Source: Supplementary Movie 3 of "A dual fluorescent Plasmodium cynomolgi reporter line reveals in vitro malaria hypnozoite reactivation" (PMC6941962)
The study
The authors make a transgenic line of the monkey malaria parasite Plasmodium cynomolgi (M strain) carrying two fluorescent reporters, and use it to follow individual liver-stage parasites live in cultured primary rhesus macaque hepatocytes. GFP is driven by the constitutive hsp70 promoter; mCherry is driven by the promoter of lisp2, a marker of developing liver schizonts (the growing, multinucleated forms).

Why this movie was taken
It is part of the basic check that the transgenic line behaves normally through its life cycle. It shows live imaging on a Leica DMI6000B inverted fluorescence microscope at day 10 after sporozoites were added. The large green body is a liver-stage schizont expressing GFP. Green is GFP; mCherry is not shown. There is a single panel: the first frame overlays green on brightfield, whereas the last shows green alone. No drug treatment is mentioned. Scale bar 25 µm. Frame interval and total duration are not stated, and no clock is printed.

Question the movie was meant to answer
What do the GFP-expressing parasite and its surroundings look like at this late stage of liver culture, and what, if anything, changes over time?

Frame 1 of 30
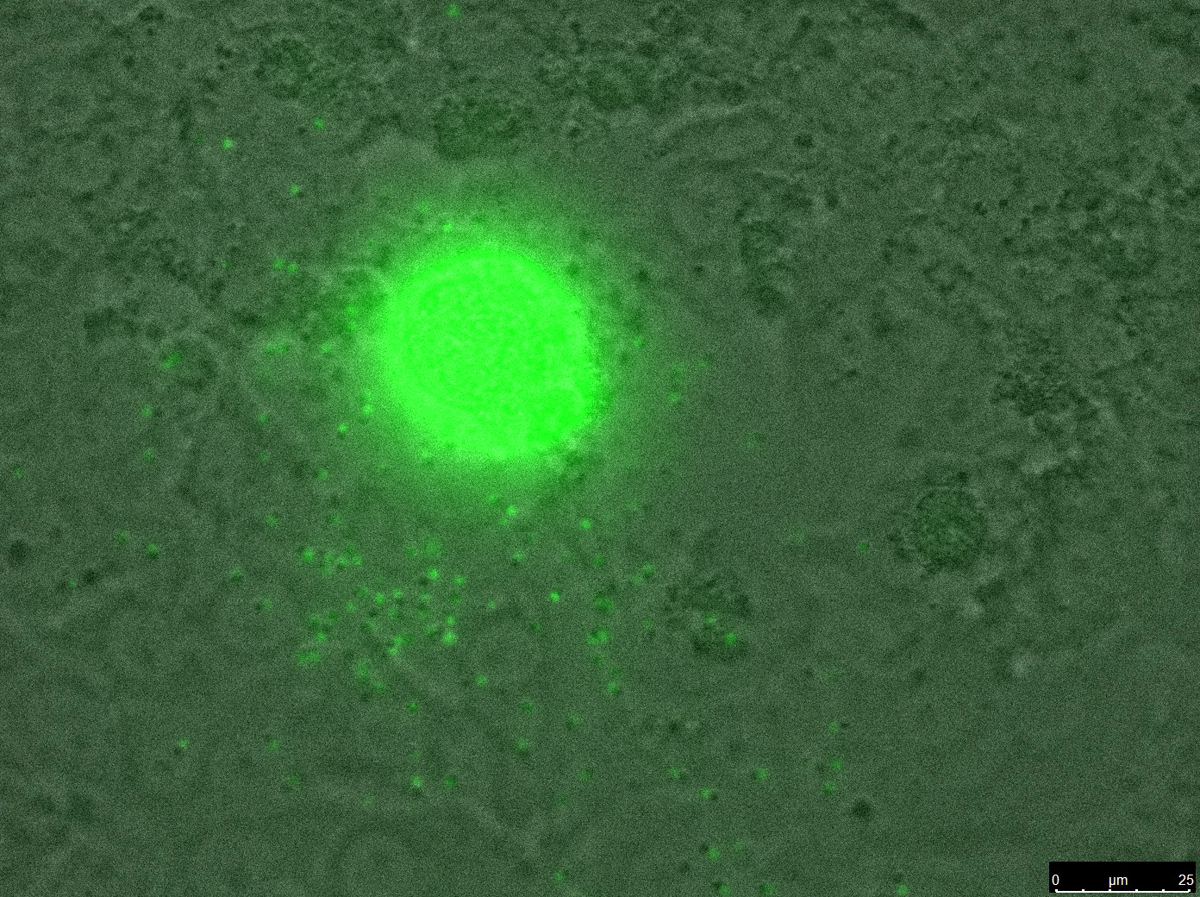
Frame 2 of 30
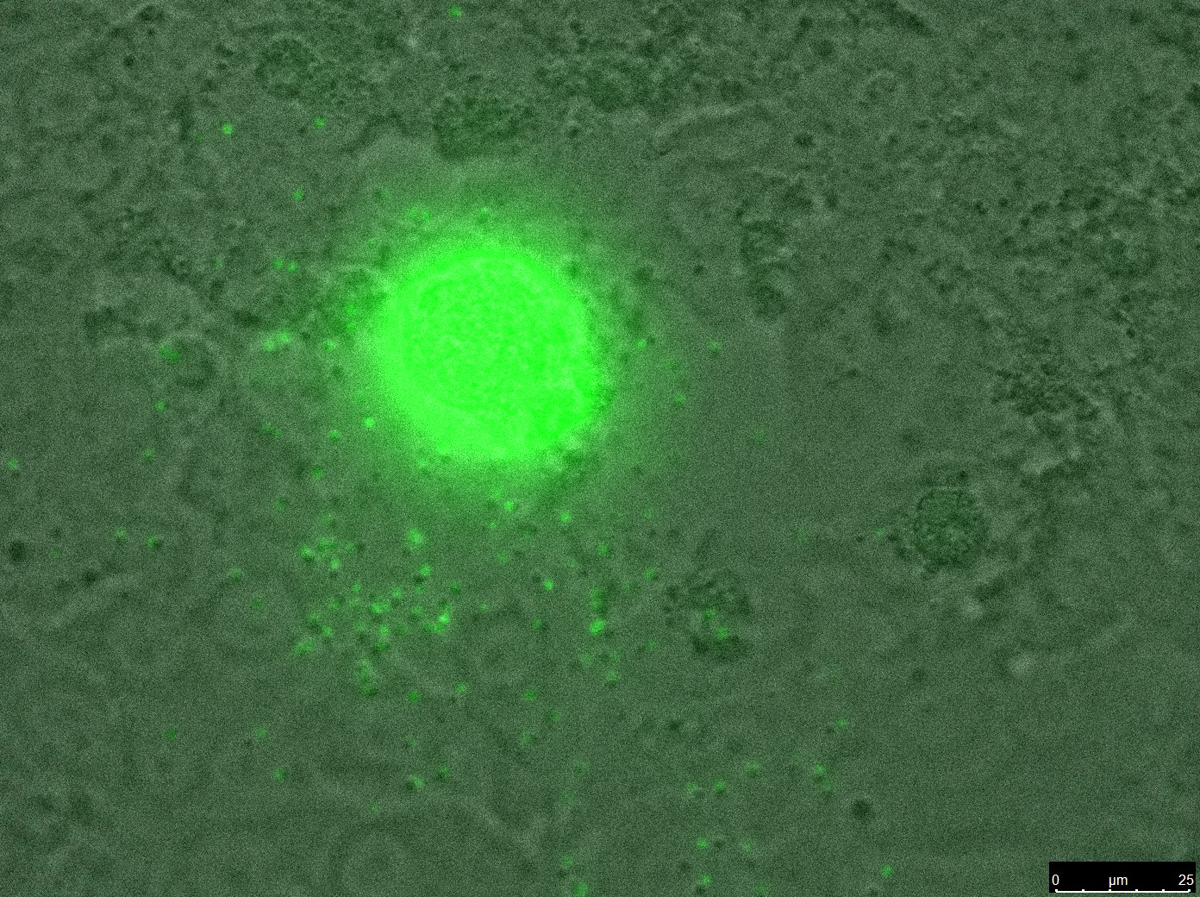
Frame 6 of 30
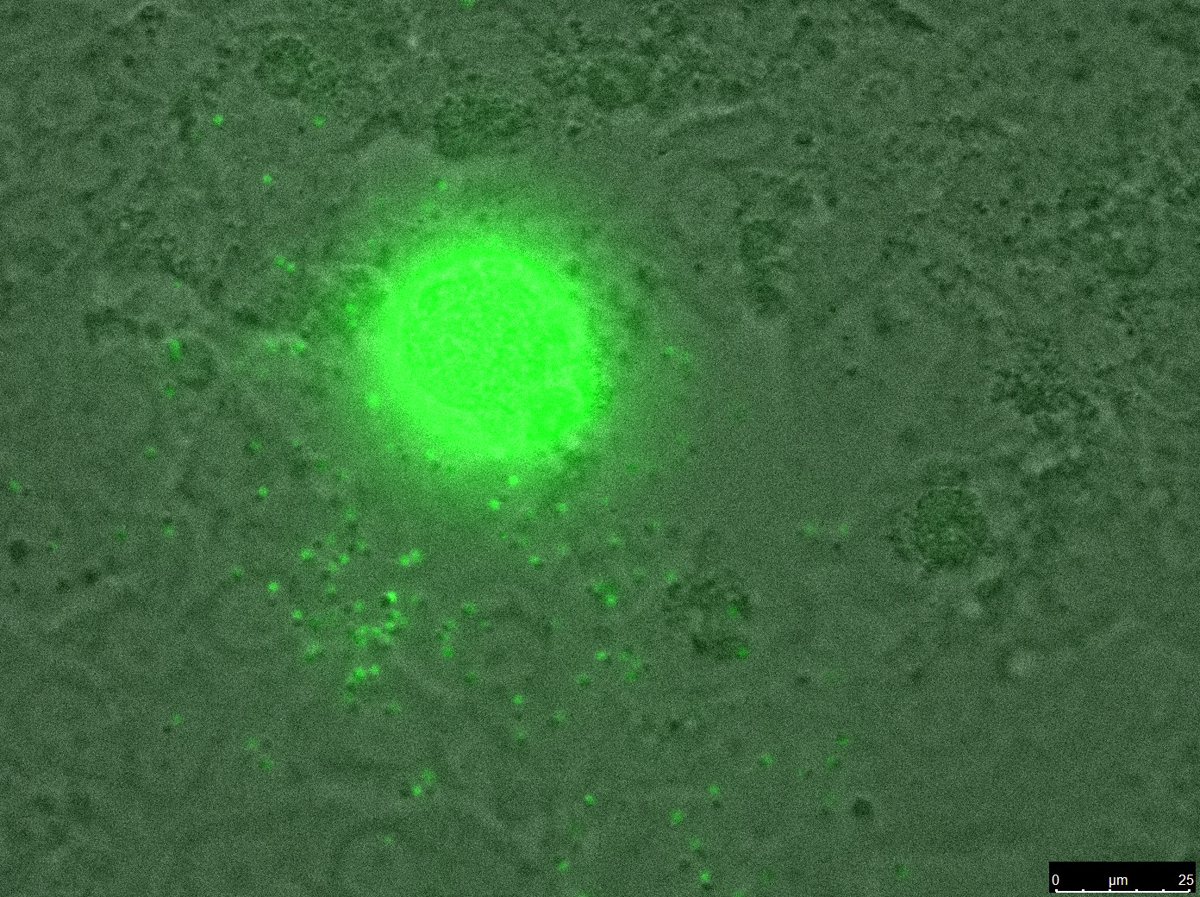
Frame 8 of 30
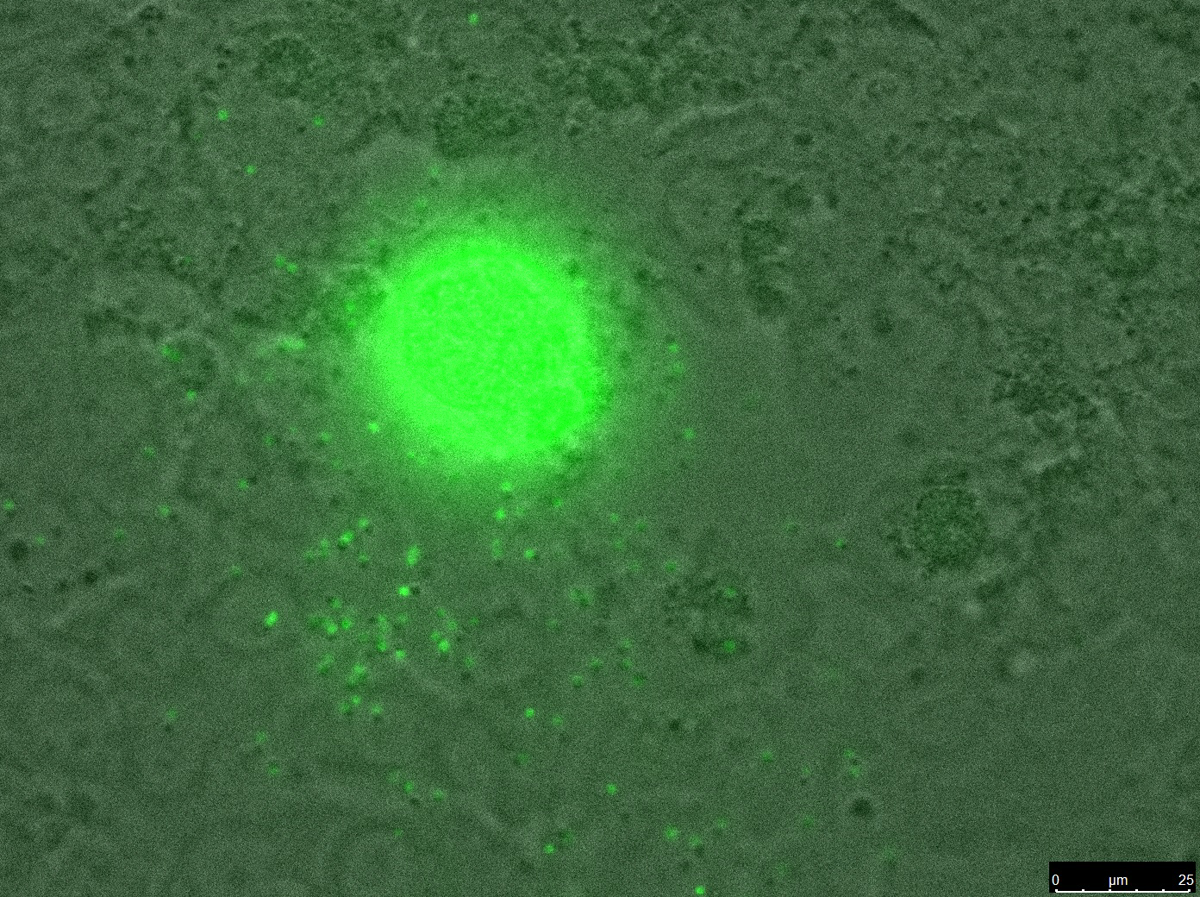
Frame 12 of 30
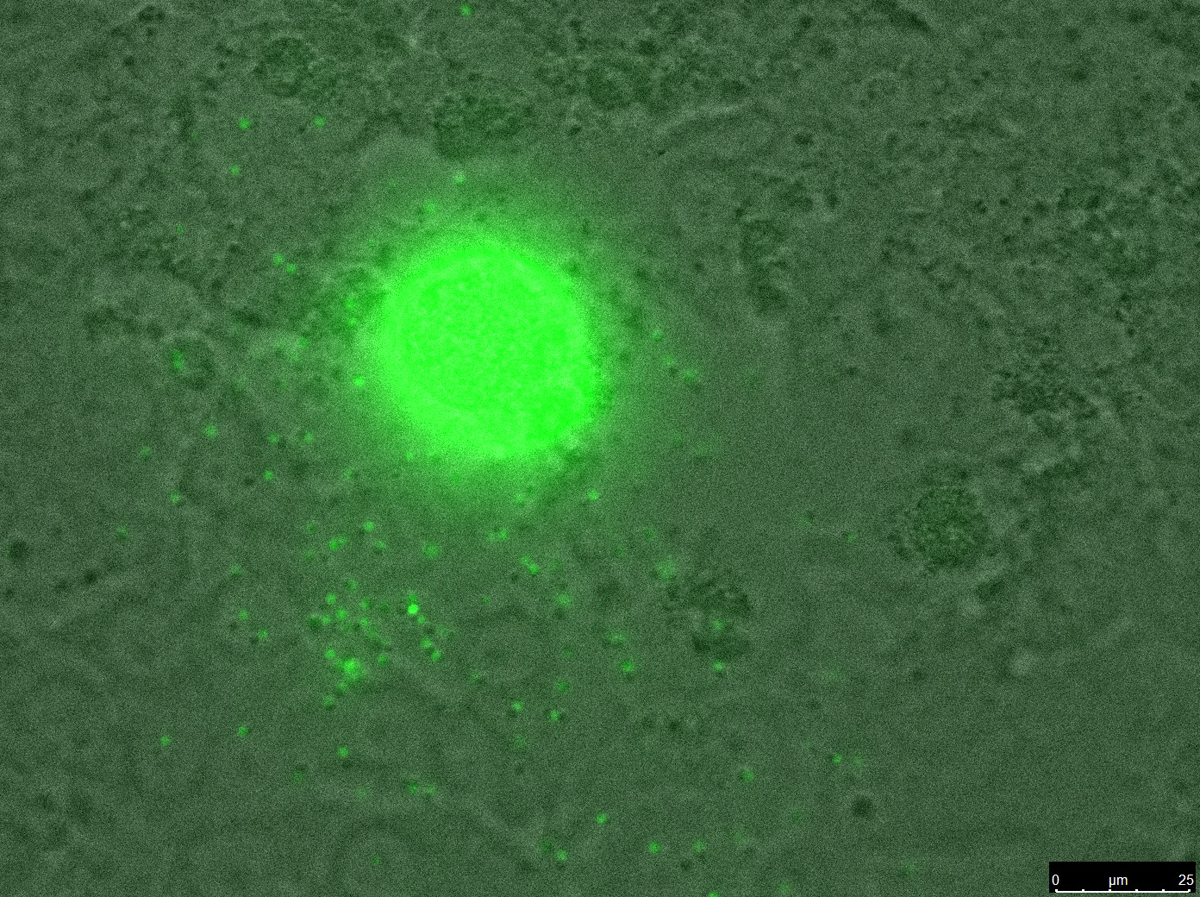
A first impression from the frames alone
Bodies are densest some 30 µm from the schizont margin, not at the margin. A parasite leaking single merozoites through its margin should give the highest density at the leak, falling with distance. Here the peak is offset, with fewer bodies between it and the sac, although glare may hide some near the margin. The sac keeps its size and GFP. A merosome-like packet that burst away from the parasite, a neighbouring schizont that had already ruptured, or local trapping would each produce an offset peak. The movie shows the offset; the source is inferred. Roughly a hundred bodies is also a small fraction of the thousands expected from a mature schizont, so this would be partial release or the residue of another parasite.

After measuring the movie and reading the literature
Loose malaria parasites cluster away from their sac
Around one mature liver-stage malaria parasite, about a hundred small glowing bodies jiggle at random, and on one side their densest group sits some 25-40 micrometres from the sac instead of against it, but the movie cannot tell where they came from.

What cannot be settled comes first. This is one parasite, one patch and one movie. The patch is already there in frame 1, so where its members came from was never filmed. No other movie I opened can repeat the test.

The observation itself holds. A mature Plasmodium cynomolgi schizont, about 37 µm across where its green signal saturates, is surrounded by roughly a hundred GFP-positive bodies, most plausibly free merozoites. In the direction of the patch they are about three times denser at 25-40 µm from the margin than at 2-15 µm, and the smoothed peak stays near 40 µm in all three thirds of the movie. In the wider south sector the peak lies at 25-40 µm in 7 of 8 profiled frames; in frame 10 the highest bin is at 6-10 µm, on four bodies. Glare does not explain it for in-focus bodies: synthetic ones added near the sac were nearly all recovered.

The offset is one patch, not a ring. Only 1 of 5 sectors peaks at 25-40 µm; two peak at 15-25 µm and two at the margin, those on very few bodies. Single-frame tests are mixed: 4 of 7 give p above 0.3.

The reader argued that a leak should be densest at the leak. That need not hold. The bodies wander randomly, equally inside and outside the patch, and crossing 30 µm would take about 280 frames (inference), so the pattern may preserve earlier events. South-sector steps show no radial drift beyond 15 µm, but 81 long tracks moved outward by 1.40 +/- 0.58 µm. Some outward bias is expected from random spreading; I did not subtract it, so slight outflow remains possible. Free diffusion fits 8 of 9 patch counts; one, at frame 20, is slightly too high, a weak hint of retention. Bodies are sparser over 5 of 7 hepatocyte nuclei but denser over two, one of them in the patch, so shaping by the cell layer is only a suggestion.

The source paper calls this merosome release. Its Fig. 2 shows clumps set apart from a day-10 sac, and Fig. 3b a loose cloud after rupture; it does not measure the offset in what I read. In P. berghei, merosome separation in culture was said never to have been recorded.

My ranking: earlier release from this sac 45%, a ruptured neighbour 28%, a packet that burst 18%, the rest undecided. Earlier frames, a z-stack and mCherry would decide. What is new is a measured offset in one field; cause and mechanism are untested.

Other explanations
1) Residue of a ruptured neighbouring schizont (about 28%). For: Fig. 3b day 11 shows a loose cloud left by a ruptured schizont. Against: no empty vacuole recognised in averaged brightfield, a weak by-eye test. 2) A packet that burst away from the sac (about 18%). For: Fig. 2 shows detached clumps about 10-35 µm from a day-10 sac; freely wandering bodies should disperse a patch in tens of frames unless it is young or retained (inference). Against: no packet or burst seen; patch bodies are as mobile as others. 3) Local retention, compatible with any source. For: 20 entries and 16 exits across a 12 µm circle; within 8 µm at frame 20, 9.7 bodies observed against 3-9 simulated for free diffusion. Against: the other 8 of 9 comparisons fall inside the simulated range, and mobility in the patch is not reduced. 4) Glare hiding a margin peak (under 5% for in-focus bodies). 5) Noise or codec artefact (under 2%): 88% frame-to-frame linking against 31% by chance. The remainder is undecided.

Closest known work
Nearest: PMC6941962 (source, opened): same line and day; Fig. 2 already shows parasite clumps set apart from a sac. Left as new: only the measured offset and the random motion of the bodies, in one field. PMC5943321 (opened, passages): P. vivax merozoite packages released and rupturing in culture; no spatial map. PMC5388802 (opened, passages): P. berghei; in vitro merosome formation and separation had never been recorded and needs shear; different species and host cell. PMC3164640 (opened, passages): P. berghei; merozoites move rapidly after vacuole rupture within host-derived membrane, whereas here bodies spread over about 100 µm. PMC9539820 (opened, passages): P. vivax; nothing found on release geometry.

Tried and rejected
Glare artefact: rejected for in-focus bodies. Transit from sac to patch: not tested decisively, because a 30 µm walk at this mobility takes about 280 frames, and new bodies appearing at the margin were not counted. Confinement in the patch: not found to lag 10. Free diffusion versus retention: inconclusive, 8 of 9 comparisons within range. Nuclear exclusion: mixed, 5 of 7. A first combined script returned no output and was rerun in parts. My earlier wording that density outside the patch falls away from the sac was too broad: true in 2 of 4 other sectors, on few bodies.

